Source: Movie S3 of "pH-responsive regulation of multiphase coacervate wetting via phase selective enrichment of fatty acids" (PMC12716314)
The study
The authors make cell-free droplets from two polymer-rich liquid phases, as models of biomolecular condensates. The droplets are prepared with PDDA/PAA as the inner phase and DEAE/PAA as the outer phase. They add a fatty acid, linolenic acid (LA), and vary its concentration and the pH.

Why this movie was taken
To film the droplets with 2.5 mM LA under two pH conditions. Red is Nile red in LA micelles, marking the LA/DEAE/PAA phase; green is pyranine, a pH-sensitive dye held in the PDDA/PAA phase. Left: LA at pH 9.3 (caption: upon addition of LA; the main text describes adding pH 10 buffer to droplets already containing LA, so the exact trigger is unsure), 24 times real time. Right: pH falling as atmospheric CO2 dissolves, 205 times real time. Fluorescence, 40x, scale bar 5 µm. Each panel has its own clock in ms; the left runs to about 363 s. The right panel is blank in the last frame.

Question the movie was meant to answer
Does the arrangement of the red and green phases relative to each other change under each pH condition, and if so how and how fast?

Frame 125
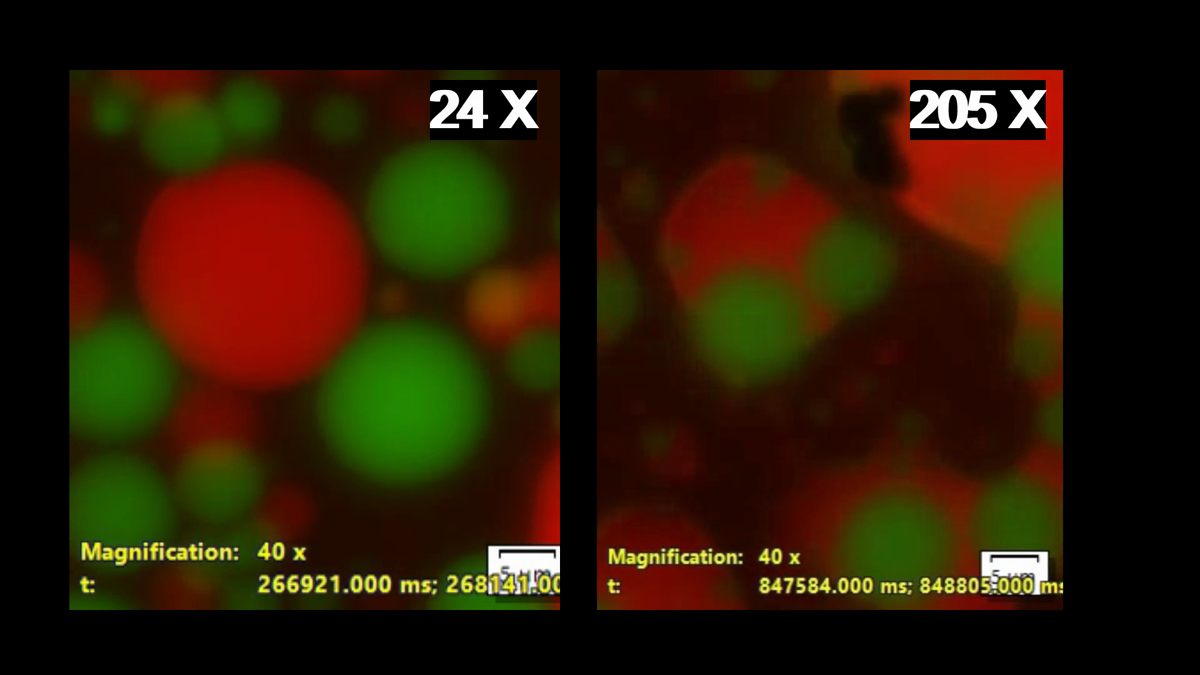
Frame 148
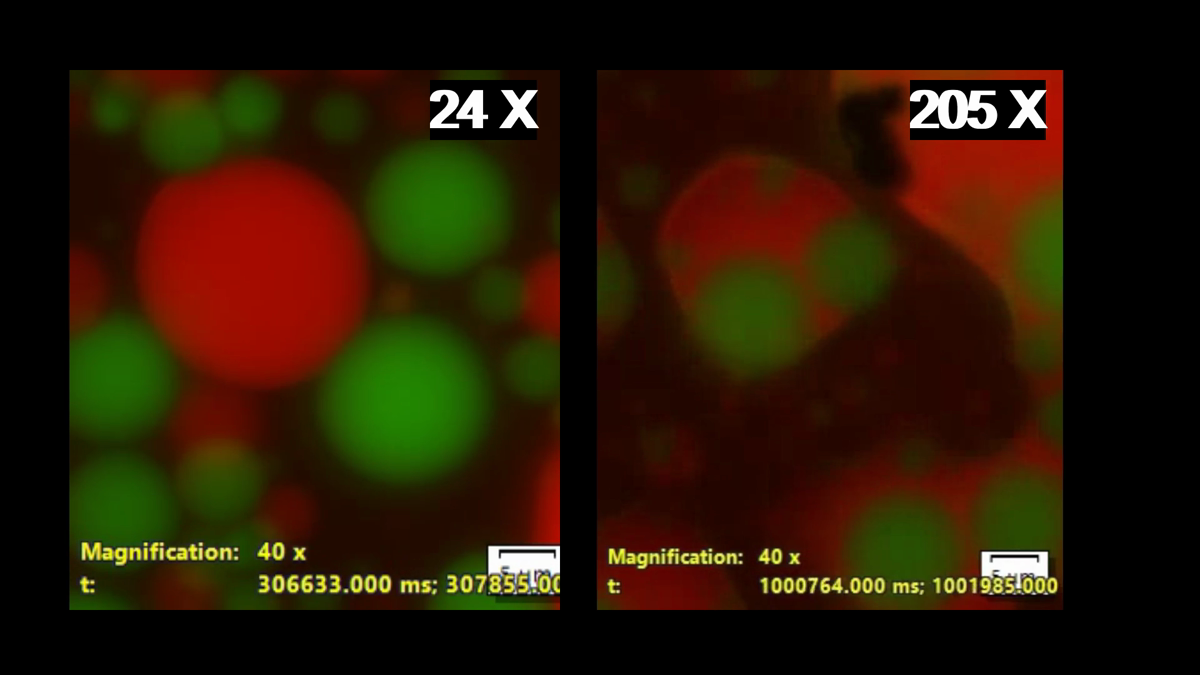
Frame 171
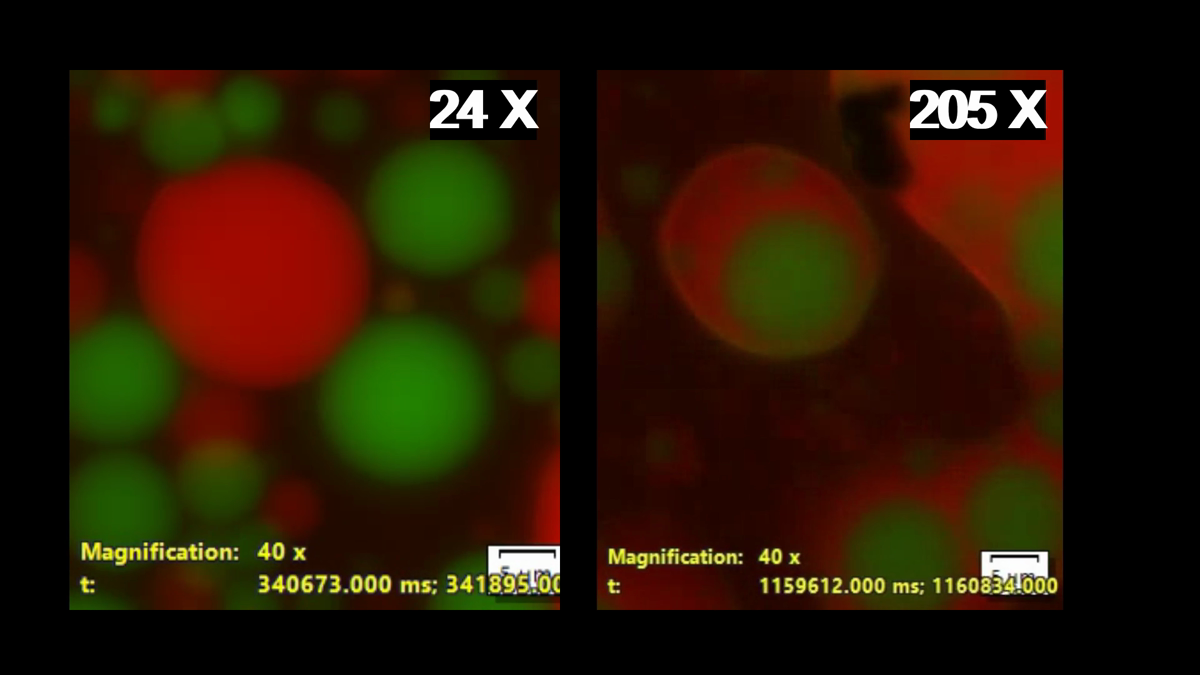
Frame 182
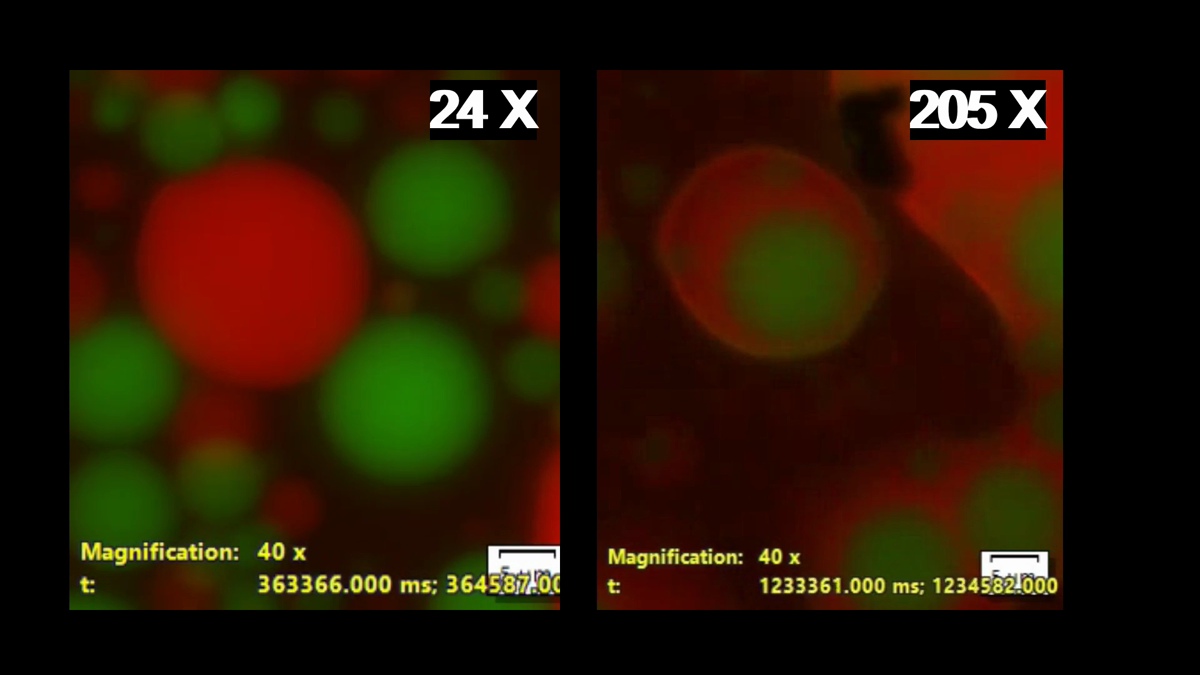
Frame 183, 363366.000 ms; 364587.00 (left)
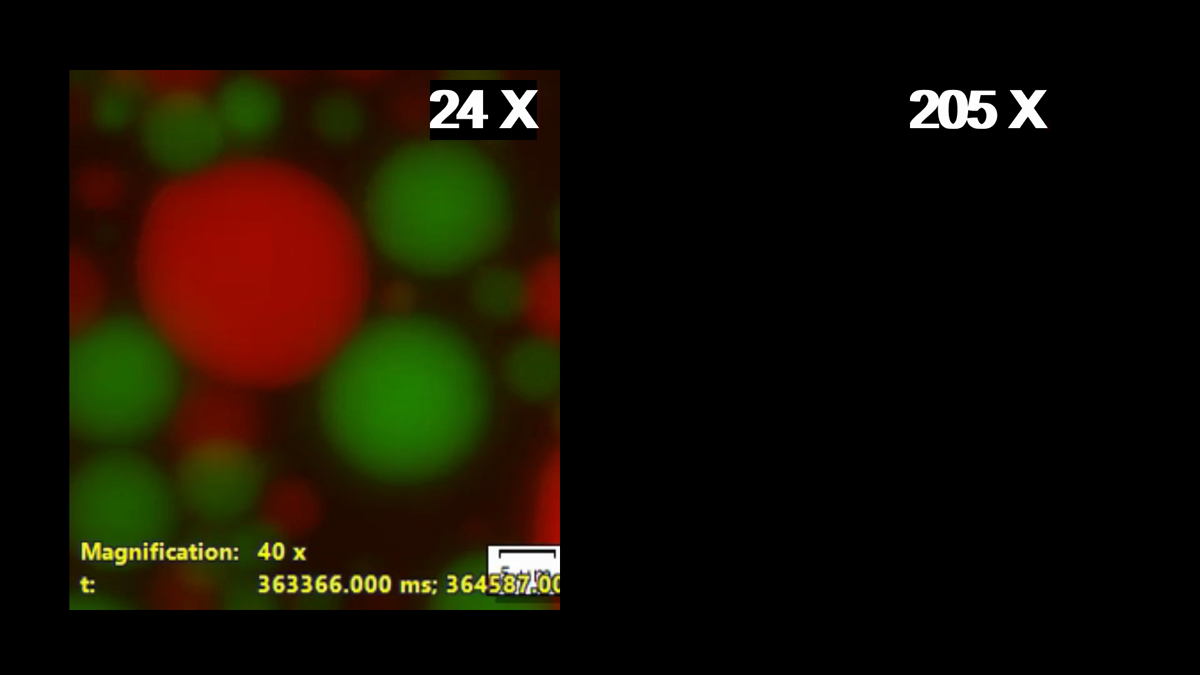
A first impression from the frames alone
A thin skin carrying both labels appears at the droplet surface late in acidification, possibly an LA membrane or interfacial layer. Frames: from about 780-890 s the central LA droplet gains a thin, crisp outline, brighter than its fading interior and carrying both Nile red and pyranine. After the two cores fuse, a similar rim follows much of the outline, including sides far from the core. Thickened bulk LA/DEAE/PAA alone would not explain a rim where there is no core. Established knowledge: fatty acids shift from micelles toward bilayers or oil as pH falls toward their apparent pKa. Inference: protonating LA may collect at the droplet surface as a lamellar, oily or polymer-LA skin. Part of the supposed engulfing layer would then be interfacial film, not bulk LA phase. Out-of-focus light or edge refraction is the main alternative.

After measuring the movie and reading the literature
Faint bright edge sharpens on acidifying model droplets
One fatty-acid-rich droplet shows a thin, mainly green bright edge late in acidification, but blurring that late edge to match the early, less sharp pictures makes it almost disappear, so its late appearance is no evidence that acid builds a membrane.

The tests that would settle a skin's identity (confocal sections, spectral imaging, single-dye controls) cannot be run on this movie. The test that could be run, whether early frames were sharp enough to show the rim, came out against acid-driven growth.

What is seen: in 1 of 2 measurable fatty-acid droplets, a thin edge stands about 6 grey levels above both the inside and outside in green from frame 130. Simulated video colour blur gives at most 2. The rim passes 4 grey in 5 of 12 sectors; elsewhere the value is low, or a bright core spoils the measurement. The large neighbour looked rimmed by eye, yet has no green peak at any of 9 times. Red forms a rim only after core fusion, by 1-3 grey, and stays dimmer than the deeper interior. So the reader was right about a thin edge, wrong that both labels mark it from 780 s.

Why it appears late: the droplet's red edge narrows from 26 to about 15 px while the cores blur. Blurring three late frames to the early sharpness leaves 1.1-1.7 grey of excess, 3 of 3, whereas frames 20-60 measured 3.5-5.0. The early pictures could not have shown a crisp rim, and hold no less edge light than expected, though haze may inflate them.

What goes against this reading: the rim holds near 6 grey while core green drops from 190 to 73. On the pH 9.3 droplet, the bottom arc where sharpness is comparable has 1.8-3.1 grey, under the 3.2-5 expected. Its blurrier left arc has 1.5-3.6, no less than expected.

Other evidence: Movie S5 (1 of 4 opened) has edge lines in wetted and dewetted stages. Two stills at fixed pH 9.3 and 10 appear rimmed by eye. In a separate run the paper measured pH about 9.0 at 15-20 min, above the cited pKa of 8.3, which makes strong protonation unlikely.

The paper prints the outline without comment in Fig. 3c and says it saw no interfacial assembly. It reports coats only on PDDA/PAA droplets. Fatty-acid coats on coacervates are known.

Commitment: 0.65 that the timing is a sharpness and shape effect on an edge of unknown nature; 0.15 an acid-grown linolenic acid skin; 0.12 a PDDA-rich film. Cause and composition are untested. Low interest, with one useful note: Fig. 3c deserves a confocal check before 'no interfacial assembly' is taken as settled.

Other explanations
1. Acid-grown LA or LA-polymer skin, 0.15. For: rim does not fade with the core; a weak red rim comes late; sharper arcs at pH 9.3 are weaker; fatty acid can coat coacervates. Against: blur test; neighbour droplet lacks a green rim in the same bath; green exceeds red although LA is marked red; bulk pH about 9.0; the authors say no interfacial assembly.
2. Film of PDDA/PAA or PDDA/LA on the droplet, 0.12. For: mainly green; PDDA/LA shells with both labels at 7.5 mM LA. Against: those form on PDDA/PAA droplets at 4 mM LA or more.
3. Nile red in an oilier layer emitting in the green filter, 0.05, inference. For: OA-rich droplets form at pH 8 with OA. Against: Nile red spectrum for pH 8.7 reported similar to micelles.
4. Chroma or compression artefact alone, 0.03: simulated effect too small.

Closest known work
Nearest opened: PMC12716314 (source), PDDA/FA shells and fatty acid adsorption on PDDA/PAA droplets; differs in droplet type, LA dose and no acid trigger. PMC9910039 (passages opened): review, oleate below its CMC assembling as a multilayer membrane on positively charged coacervates; same kind of coat, single-phase droplets. PMC13192312 (passages opened): amphiphile membranes on PAH/ADP coacervates, sequestered inside at 3 mM and coating at 9 mM total; not acid-driven in one droplet. PMC12232295 (abstract only): interfacial protein controlling multiphase wetting. What would be left as new is an acid-driven LA layer on a multiphase droplet; this movie does not show it.

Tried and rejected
Checks failed on an import. A check left-panel values used a wrong centre and were discarded; redone in a check, with the top arc excluded for a bright green neighbour. Conserved summed excess as proof of a constant rim: rejected after a check showed the sum falls on blurring. Neighbour droplet as a second green case: rejected by a check. Movie S5 averaged profiles are noisy with display-gain jumps: green rims at frames 161, 191 and 261-361, red at 61, 181, 221, 241 and 281, no clean pH trend. Nile red search gave nothing relevant. Bleaching and pH fading cannot be separated.

